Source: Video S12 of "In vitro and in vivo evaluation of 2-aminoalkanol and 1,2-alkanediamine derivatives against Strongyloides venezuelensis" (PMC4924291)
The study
The authors synthesise 25 sphingosine-related compounds and test them on cultured infective third-stage larvae (L3) of the nematode S. venezuelensis, on a mouse macrophage line for toxicity, and, for some compounds, in infected mice.

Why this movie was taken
It is part of the larval motility record, made at 24, 48 and 72 h after treatment; this file is the 72 h record for diamine 18 (tert-butyl N-(1-aminohexadecan-2-yl) carbamate). About 100 decontaminated L3 per well were kept at 28 °C and filmed on an inverted microscope after 2 min of stimulation with natural light. There is no fluorescent marker. On-screen labels name the condition: the file opens with a title and "Untreated" and ends with "350 µM Diamine 18". The tested doses were 1, 10, 35, 70 and 350 µM; which of the intermediate doses appear is not confirmed. The 72 h is time since treatment, not a running clock. Frame interval, playback speed and scale are not given.

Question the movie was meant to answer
Does larval movement at 72 h differ between untreated larvae and larvae given diamine 18, and does it depend on dose?

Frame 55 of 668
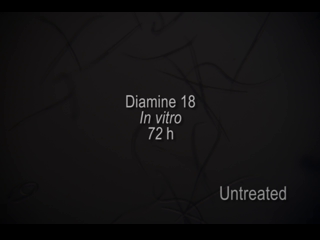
These are infective third-stage larvae of *Strongyloides venezuelensis*, a rodent parasite, at the stage that finds and penetrates host skin. The larva is a slender tube: a tough cuticle encloses pressurised fluid that acts as a skeleton, with longitudinal muscle beneath. In better-studied nematodes, acetylcholine-releasing motor neurons contract muscle on one side while GABA neurons relax the other, sending bends along the body. Infective larvae do not feed, so they probably pay for this movement from stored lipid.

Motility therefore reads out nerve, muscle and energy supply together. Diamine 18 pairs a long, sphingosine-like hydrocarbon chain with amine chemistry, so it might disturb membranes or sphingolipid metabolism, though movement alone cannot identify the target, nor separate paralysis from death.

The untreated larvae, 72 h into the assay, set the baseline. Their bodies are intact, slender and in mixed postures: one holds a smooth S-shaped bend, another is hooked at one end, and several are gently curved or nearly straight, crossing one another. The bends fit larvae with working, unevenly contracted muscle, but a single frame, dimmed behind the title, cannot show whether any larva is moving. The following frames must establish that before any treated larvae are judged.

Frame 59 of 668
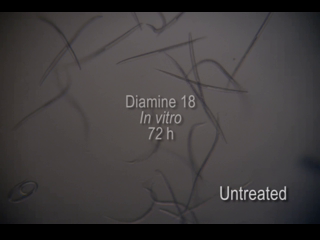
The untreated larvae are actively swimming, so at 72 h at least some still have working nerve, muscle and energy supply. In the middle of the group, one larva goes from a shallow bow to nearly straight in two steps. The S-shaped larva swings its trailing end from upturned to downturned, turning the S into a single arch, and the hooked larva near the top edge opens into a wider curve. Drift in the well cannot explain this, because neighbours crossing these bodies stay almost in place.

Straightening alone could be muscle relaxing while the pressurised body and cuticle spring back. Swinging past straight to the opposite side probably needs the opposing muscle to contract, which fits alternating dorsal and ventral activity.

Activity is uneven: several straight larvae barely change over these four frames. They may simply be resting, so stillness this brief cannot be scored as paralysis in the treated wells either.

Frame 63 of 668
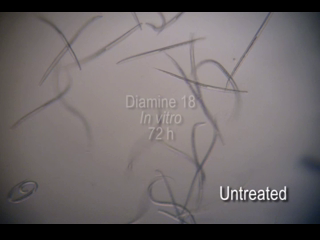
The untreated larvae keep swimming, and the bends are now deep as well as repeated. At the lower edge of the group, one larva curls its free end into an open hook while the rest of its body stays roughly in place. A bend this tight and local suggests strong contraction on one side with the opposing muscle relaxed, not passive recoil. The arched larva draws in one limb of its arch and turns its other end down more steeply, so its bend is shifting along or tightening. Between them, another larva swings from a shallow curve to a steep one, its outline smeared by speed or by leaving the focal plane.

The crossed larvae in the upper group hardly change. The small oval coil holds its shape too; its outline is about one larva long, so it is probably a tightly curled larva, resting or immobile. Even the untreated group mixes active and still individuals.

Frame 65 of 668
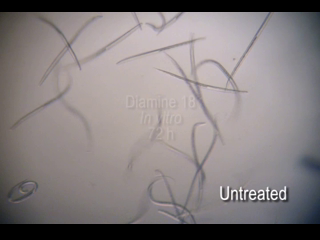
The untreated larvae show no real change of posture between these two frames, and the pause probably belongs to the recording rather than to the animals. Every larva, even the fastest, repeats almost exactly the same pose while the title fades, including one still smeared as if caught in mid-stroke. Swimming larvae would hardly all stop in the same instant, so the film most likely repeats a picture here. The lower-edge hook and the steeply turned end of the arch therefore cannot be read as sustained contraction, nor the interval as a rest.

The smear itself says something about the animals. The larva between the hook and the arch had a clear outline a few frames earlier, in nearly the same place, so its blur more likely comes from a fast stroke during one exposure than from lying out of focus. That makes it one of the most vigorous benders in this group.

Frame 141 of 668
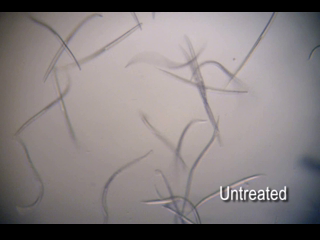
The untreated larvae are swimming vigorously at 72 h, and stillness in some of them proves temporary. The tightly coiled larva, which I called resting or immobile, is clearly active: it loosens into a ring, unrolls, loops up again, then opens through an S into a broad hook. Such reversals probably need muscle on opposite sides to take turns contracting.

In the upper group, a larva that lay almost straight now undulates, its free end flipping up and down as its body forms opposing bends. That suggests contraction differs along the body as well as between sides. The arched larva mostly keeps its arch while its far end repeatedly swings inward and outward, so one region can beat while another stays bent.

Even the crossed larvae are not inert: one of the crossed pair bows its lower end outward, then curves it the other way, and a larva below them curls both ends into tight loops and reopens. The pair's darker partner and the long straight larva near the right edge change little. The baseline is therefore strong motility in nearly every larva, at uneven rates.

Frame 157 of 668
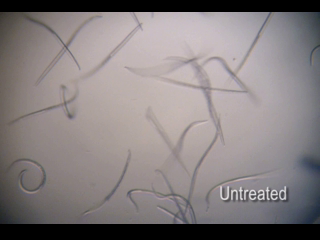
The untreated larvae keep bending strongly, and their nerve and muscle can both reverse a bend and hold one. The larva that had opened into a broad hook tightens through a C into a spiral, then keeps that coil over the last frames. Its curvature stays on one side along most of the body, so muscle there is probably contracting together rather than passing a wave. Its neighbour does the opposite, straightening from its arch and bowing briefly to the other side before almost straightening again.

Beside the label, a larva first curls one end, then hooks the other as the first straightens. This could be a travelling bend or two locally controlled contractions. In the upper group, a nearly straight larva folds and appears shorter, probably because part of it bends out of the focal plane.

The long larva near the right edge, which I listed as barely changing, shifts sideways and returns without bending, just as the arched larva crossing it swings its end inward. It may have been pushed, or be moving at its unseen far end, so this does not show that it is active. The crossed pair is nearly quiet in this interval.

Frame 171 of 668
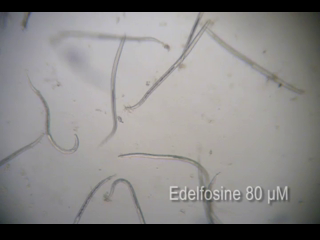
The untreated larvae swim right up to the end of their sequence. The coiled larva winds its spiral tighter, so its one-sided contraction is still being strengthened rather than merely held. Its neighbour throws its bow to the opposite side and then back again, as expected if opposing muscles take turns. At the lower edge, another larva draws its hook into a loop.

The larvae now on view are a different group, treated with 80 µM edelfosine, probably as a reference compound. Edelfosine is an ether lipid that, in tumour cells, inserts into membranes and can trigger apoptosis. These larvae keep their outlines, some straight, others hooked or arched, so gross disintegration is not evident. Particles cling to several bodies and tips; they might be compound precipitate, microbes or material from damaged larvae, or adhere more easily to larvae that move little. One frame cannot show paralysis, because live untreated larvae also held such postures.

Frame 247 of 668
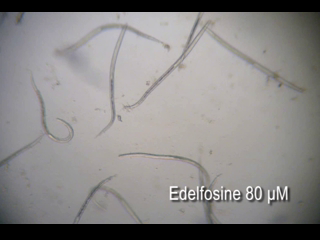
At least three larvae under edelfosine can still bend, so 80 µM has not abolished nerve-muscle function in all of them by 72 h. The upper larva, its particle-bearing tip nearly fixed, arches one way, swings its free end through an S into a deep bend the other way, then returns to the arch. That reversal probably needs opposing muscles to alternate. The lower hooked larva repeatedly reshapes and shifts its free end, while the hooked larva on the left slowly curls its tip inward, suggesting stronger one-sided contraction.

The upright larva shifts along its length in step with the swinging larva touching its end, so it is probably being pushed and pulled rather than swimming. The crossed pair, the long larva beside them and the bent larva above the label stay essentially still; they may be paralysed, dead or resting. Because debris also sticks to moving larvae, particles are not a reliable sign of immobility.

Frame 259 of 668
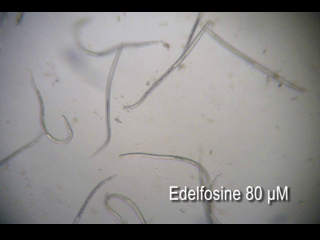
The upper larva under edelfosine still coordinates bending along its body, not just side to side. Its free end curls upward first while the middle remains arched, making an S. The new bend then spreads toward the particle-bearing tip, flattening the old arch into a deep opposite curve that nearly stops changing. Such spread suggests successive muscle regions are being activated in turn, so motor signalling probably still works along much of the body. In *C. elegans*, bends run head to tail during forward swimming, but neither end can be identified here.

The left hooked larva now slowly opens the curl it had been tightening, by relaxation and elastic recoil or by opposing muscle. The lower hooked larva reshapes faster: its faint free limb lengthens into a clear, narrow hook, and the whole bend draws back from the neighbour it had been touching.

The upright larva again shifts lengthwise as its touching neighbour sweeps down, supporting passive displacement. The crossed pair, the long larva and the bent larva above the label remain still, strengthening but not proving persistent immobility.

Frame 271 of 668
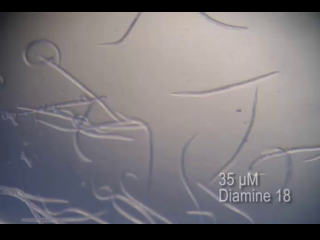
Under edelfosine, at least three larvae keep moving to the end of their sequence, so at 80 µM motor function is still present in part of this group at 72 h. The upper larva holds its deep hook, then begins to open it, while the left hooked larva slowly continues uncurling. The lower hooked larva reshapes faster: its narrow hook broadens into a wide arch as it draws back toward the edge of view, blurring for a moment, probably from speed. The crossed pair, the long larva and the bent larva above the label never visibly bend, so paralysis or death becomes more likely for them, though prolonged rest is not excluded.

The larvae now on view were given 35 µM diamine 18. Their outlines are intact, so any damage has not caused gross disintegration. Many are nearly straight or gently bowed, some tangled together; the ring at one end of a straight body could be a coiled tip or two overlapping larvae. Untreated larvae showed similar shapes while alive, so the following frames must show whether these bodies can still bend. The changed illumination makes body brightness an unsafe comparison.

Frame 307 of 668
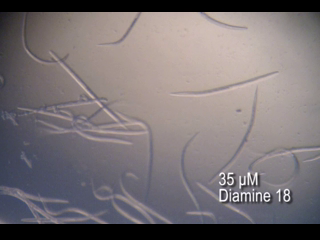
At least three larvae under 35 µM diamine 18 still bend at 72 h, so this dose has not abolished motor function in all of them. The ring I could not resolve proves to belong to a separate larva overlapping a straight one: it springs open quickly, keeps a down-hooked tip for a while, then sweeps into a broad curve with that tip turned up. In the tangle, another larva's lower limb straightens from its bow and whips to the opposite side, smearing mid-stroke, while its upper part arches and straightens again. These reversals probably need opposing muscles to alternate. Near the label, a third larva swings its free part and curls into a wide loop.

The straight larva shifts slightly as the ring opens but does not bend, so its neighbours probably push it. Most other larvae, including the isolated bowed ones and the lower cluster, keep their postures. They may be paralysed, dead or resting; fewer movers than in the untreated group hints at partial impairment, but this interval is short.

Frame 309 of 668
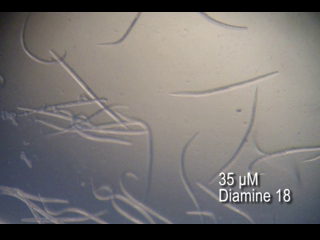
The movers under 35 µM diamine 18 can still make fast, large strokes, so whatever the compound has done, muscle in these individuals still contracts strongly at 72 h. The larva near the label breaks open its wide loop within two frames, and its free end, thin and blurred by speed, now rises beside the bowed larva. The hooked body that it crosses has kept the same shape since this group came into view, so it is a separate larva that happens to lie across the loop, and a still one.

The former ring larva, at upper left, deepens its broad curve slightly and lifts its tip further, so one-sided contraction is probably still building. In the tangle, a limb that had been straight now bends over at its end.

The isolated bowed larvae and the lower cluster keep their shapes. Over so short an interval this adds little to the case for paralysis, but it sharpens the contrast between vigorous and motionless individuals at the same dose.

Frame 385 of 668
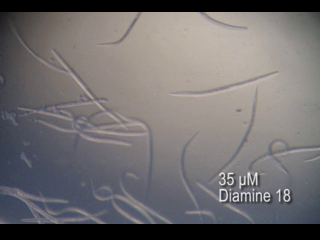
At 35 µM diamine 18, the same few larvae still alternate sustained bends with full reversals at 72 h, so their motor control remains flexible as well as strong. The former ring larva holds its deep C while its tip curls over the straight larva's end. It then opens abruptly into an S with the tip turned down, and settles into a shallow bow. Prolonged one-sided contraction therefore gives way to opposing activity, which argues against a fixed, spastic paralysis in this individual. The straight larva is levered sideways by this stroke and swings back afterwards, so its shift is probably passive.

Near the label, the swinging larva coils into a tight ring and reopens into a crossed loop, while the hooked body it crosses stays put. In the tangle, a free limb swings repeatedly around a small central loop.

The isolated bowed larvae and lower cluster still do not bend, which makes lasting paralysis or death more plausible for them. The response at this dose looks divided between individuals rather than uniformly slowed.

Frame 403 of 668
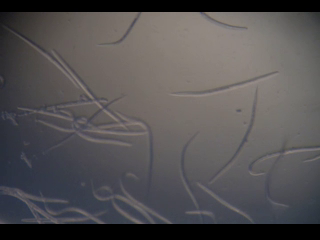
The active larvae under 35 µM diamine 18 now unfold from tight postures, so their muscle can release a bend as well as make one. At upper left, the former ring larva bends into an S with a sharply down-turned tip, then straightens beside the still larva it touches. Elastic recoil of cuticle and body fluid could do much of that straightening. The larva near the fading label needs more than recoil: it opens its crossed loop into an S, then swings its lower tip from one side to the other, which probably requires opposing muscle.

In the tangle, the swinging limb lines up with a newly extended end on the other side of the small loop, so both probably belong to one larva that has opened out almost straight.

The isolated bowed larvae and lower cluster still do not bend as the scene dims. The divided response therefore persists, but their stillness cannot distinguish death from paralysis or rest.

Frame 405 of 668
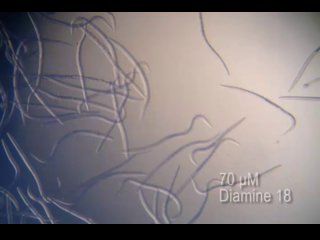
The larvae now on view are a different group, given 70 µM diamine 18, twice the previous dose. They are still slender, intact tubes, so 72 h of exposure has not caused gross rupture or collapse of the cuticle. Finer membrane damage would not show at this scale.

Many bodies are curved: an isolated larva hooks sharply at one end while the rest stays gently bowed, another has a steep hump near its tip, and others form S-shapes. Such local bends could mean muscle is contracting unevenly under nervous control, but a contracture or a posture fixed at death could look similar. No larva has yet visibly changed posture, because this group has only just come into view.

Reversal of these bends would be the useful evidence. It should be sought first in the isolated larvae, since in the dense tangle one active larva could drag still neighbours. More curved bodies here than at 35 µM does not yet mean more activity.

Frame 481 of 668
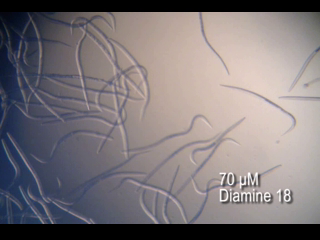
At least four larvae under 70 µM diamine 18 can still bend at 72 h, so doubling the dose has not abolished motor function across the group. In the tangle, one larva swings its faint free limb from a downward-opening arch through nearly straight to an upward-opening curve, then back into a deep arch. That reversal probably needs opposing muscles to alternate. Near the dark edge of the tangle, an upright larva loses the hook at its upper end and shifts its lower end, while another at the very edge bows outward and straightens again. The arched larva near the bottom uncurls its hook slowly through much of the interval, which relaxation and elastic recoil could explain.

The isolated larvae give the opposite answer: the sharp hook, the steep hump and the S beside the label never change. Their curvature is therefore not a sign of activity, and contracture or a posture fixed at death becomes more plausible, though rest is not excluded. One still larva in the tangle looks granular and uneven beside its smooth neighbours, perhaps from tissue breakdown or adhering particles.

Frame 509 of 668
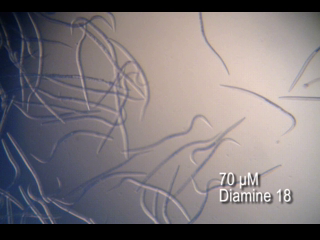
The active larva in the tangle still switches between holding a bend and releasing it under 70 µM diamine 18, so its motor control remains phasic rather than locked in contracture. Its faint limb keeps the deep arch at first, then opens quickly into a straight diagonal and barely changes afterwards. Elastic recoil could do this straightening once muscle relaxes. The body remains sharply bent beyond the straightened limb, among its crossing neighbours, so relaxation is probably regional, although overlap makes it hard to trace one body through that bend.

At the dark edge, a bowed body gives way to a straighter outline and a small hook shifts and shortens, so movement continues there, whether in one larva or two. The arched larva near the bottom now changes little.

The isolated larvae and the granular one still do not bend. Their persistent stillness strengthens the case for lasting paralysis or death, and activity again looks confined to a few individuals, as at 35 µM.

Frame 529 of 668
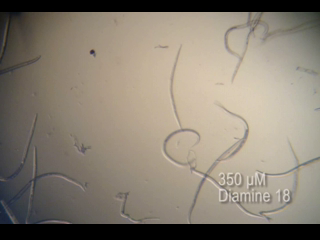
The active larva in the 70 µM tangle keeps working to the end of its sequence. Its straight diagonal limb gradually steepens and bows, while a hooked end across the crossing widens until it pokes past the curved neighbour. If both belong to one larva, as seems likely, bending is building at separate regions, so its muscle still responds after the earlier release. The isolated larvae and the granular one never bend, so paralysis or death remains likely for them, with rest not excluded.

The larvae now on view were given 350 µM diamine 18, the highest dose. Several remain slender and outlined, one in a near-complete ring, but a thin, sharply kinked body near the bottom looks collapsed, as if it had lost internal pressure. It could be a dead larva, an empty cuticle or debris. Ragged fragments and a pale, pouch-like remnant beside the ring may be shed cuticle, tissue or precipitated compound. A spindle-shaped gap along another body could be lifted cuticle or two overlapping larvae. Damage is therefore plausible, but one frame cannot show whether any larva moves.

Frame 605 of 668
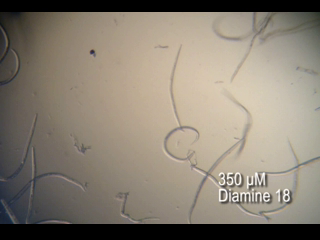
At least three larvae under 350 µM diamine 18 still bend at 72 h, so even the highest dose has not abolished motor function in all of them. The larva right of the ring swings its free end from a leftward bend into an upright S, slowly straightens, then whips back leftward, its tip blurred. Straightening could be elastic recoil, but the repeated reversal probably needs opposing muscles. In the upper cluster, another larva's arched limb swings across its straight neighbour and curls into an upturned hook; at the left edge, a nearly straight limb bends progressively into a rounded arc.

The spindle-shaped gap disappears when the moving larva's other end pulls away, so it was space between two overlapping larvae, not lifted cuticle.

The ring barely shifts, while the straight larva above it, most lower-left larvae and the kinked body do not bend. Activity again looks divided between individuals, with no clear stepwise loss across doses, although these are different larvae in small fields.

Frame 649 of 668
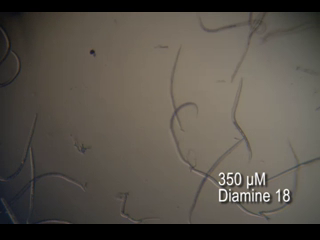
Larvae under 350 µM diamine 18 keep bending to the end of their sequence, and one I had listed as barely shifting, the ring, is a living larva. It slowly unwinds into an open hook, and its other end reaches the pale pouch-like remnant. The body running on from there toward the label is probably a second larva touching tip to tip, because the unwound larva is already about as long as its neighbours. Relaxation and elastic recoil could explain the opening.

The larva to its right still coordinates bending along its body. Its free end flips quickly from left to right, making an S, while the older bend shifts toward the other end. It then straightens more slowly. This suggests successive muscle regions are activated, so motor signalling probably persists there.

In the upper cluster, the looped limb gradually opens and extends, and beside the label another curved end straightens. The kinked body, the straight larva beside the ring and most lower-left larvae still do not bend. Some may be dead or paralysed, but this dose has not silenced the group by 72 h.

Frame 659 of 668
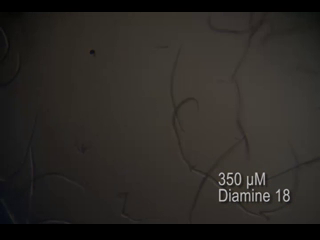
Larvae under 350 µM diamine 18 are still bending as the scene fades, so motor function persists in some until the record stops. The larva right of the hooked one begins another leftward stroke: its free end sweeps across until it meets the tip of the still larva above, while the old kink flattens and the limb bows the other way. This new bend, appearing first near the free end, again suggests that muscle regions are activated in turn. In the upper cluster, the limb that had been extending quickly draws back, blurring as it forms a steeper hook, so its opening was one phase of active bending. The former ring larva shifts its hook only slightly.

The kinked body and lower-left larvae remain still. Across this movie, diamine 18 leaves movers at every dose shown, beside many non-movers. Partial impairment is possible, but small fields of different larvae cannot establish a dose response or separate death from paralysis.

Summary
*Strongyloides* infective larvae swim by bending a pressurised, cuticle-covered body. Longitudinal muscle contracts on one side, and motor neurons, judging from better-studied nematodes, relax the other. Motility at 72 h therefore reads out nerve, muscle and probably stored energy together.

Untreated larvae (frames 55 to about 170) coiled, uncoiled and reversed deep bends; nearly all moved, including some that first looked inert. Under 80 µM edelfosine (171 to about 270), at least three larvae bent, one with a bend spreading along its body, while several never moved. Under 35 µM diamine 18 (271–403), a few larvae made fast reversals among many still ones. Under 70 µM (405 to about 528), movement was confined to at least four larvae, mostly in the tangle, while isolated curved larvae stayed fixed. Under 350 µM (529–659), at least five larvae bent, one with sequential bends, beside motionless larvae and a kinked, collapsed-looking body. These are separate groups, so the sequence is not one population declining over time.

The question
Movement does differ from the untreated group in these fields. Over stretches of equal length, the share of visible body outline that stayed in place was about 3–13% in untreated larvae, 43–46% under edelfosine, and 63–67%, 71–74% and 49–58% under 35, 70 and 350 µM diamine 18 (debris counts as still, and ranges reflect the cut-off and window chosen). Yet movers persisted at every dose shown, including 350 µM, so complete paralysis of the group is ruled out in these fields.

Dose dependence is not established at 72 h: stillness does not rise stepwise from 35 to 350 µM, and 1 and 10 µM are not in the film. In the companion films the same measure was about 23–44%, 37–43% and 66–74% at 24 h, and 11–18%, 40–49% and 46–58% at 48 h. There the top dose was stiller than 35 µM, so an effect of dose remains possible. Each condition is one small, brief field. The untreated and edelfosine clips also appear in the 72 h film for diamine 17, so they are not independent controls. Stillness cannot separate death, paralysis and rest.

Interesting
1. Treated larvae seem divided into vigorous and motionless individuals rather than uniformly slowed. This could reflect differences in uptake, energy reserve or tolerance, or simply rest. Confidence is moderate. In *S. ratti*, other diamines of this family half-blocked larval migration at 0.8–8 µM [PMC11458022], so bending may outlast effective migration, though species, compounds and assay differ. Tracking individuals through treatment, repeated stimulation and washout, with a viability dye and a migration assay, would test both ideas.

2. Some isolated larvae at 70 µM hold sharp hooks, humps or S-shapes throughout (frames 405–527). Locked contraction or a posture fixed at death is possible. The stillness is clear, but its cause is uncertain. Touch or heat stimulation, a muscle relaxant and viability staining could separate these.

3. A granular larva at 70 µM and a kinked, collapsed-looking body with fragments and a pale remnant at 350 µM may indicate tissue or cuticle damage. Precipitate, adhering particles or shed cuticle could also explain them. Confidence is low. Electron microscopy, dye-permeability assays and compound-only wells would help, compared with untreated and heat-killed larvae.

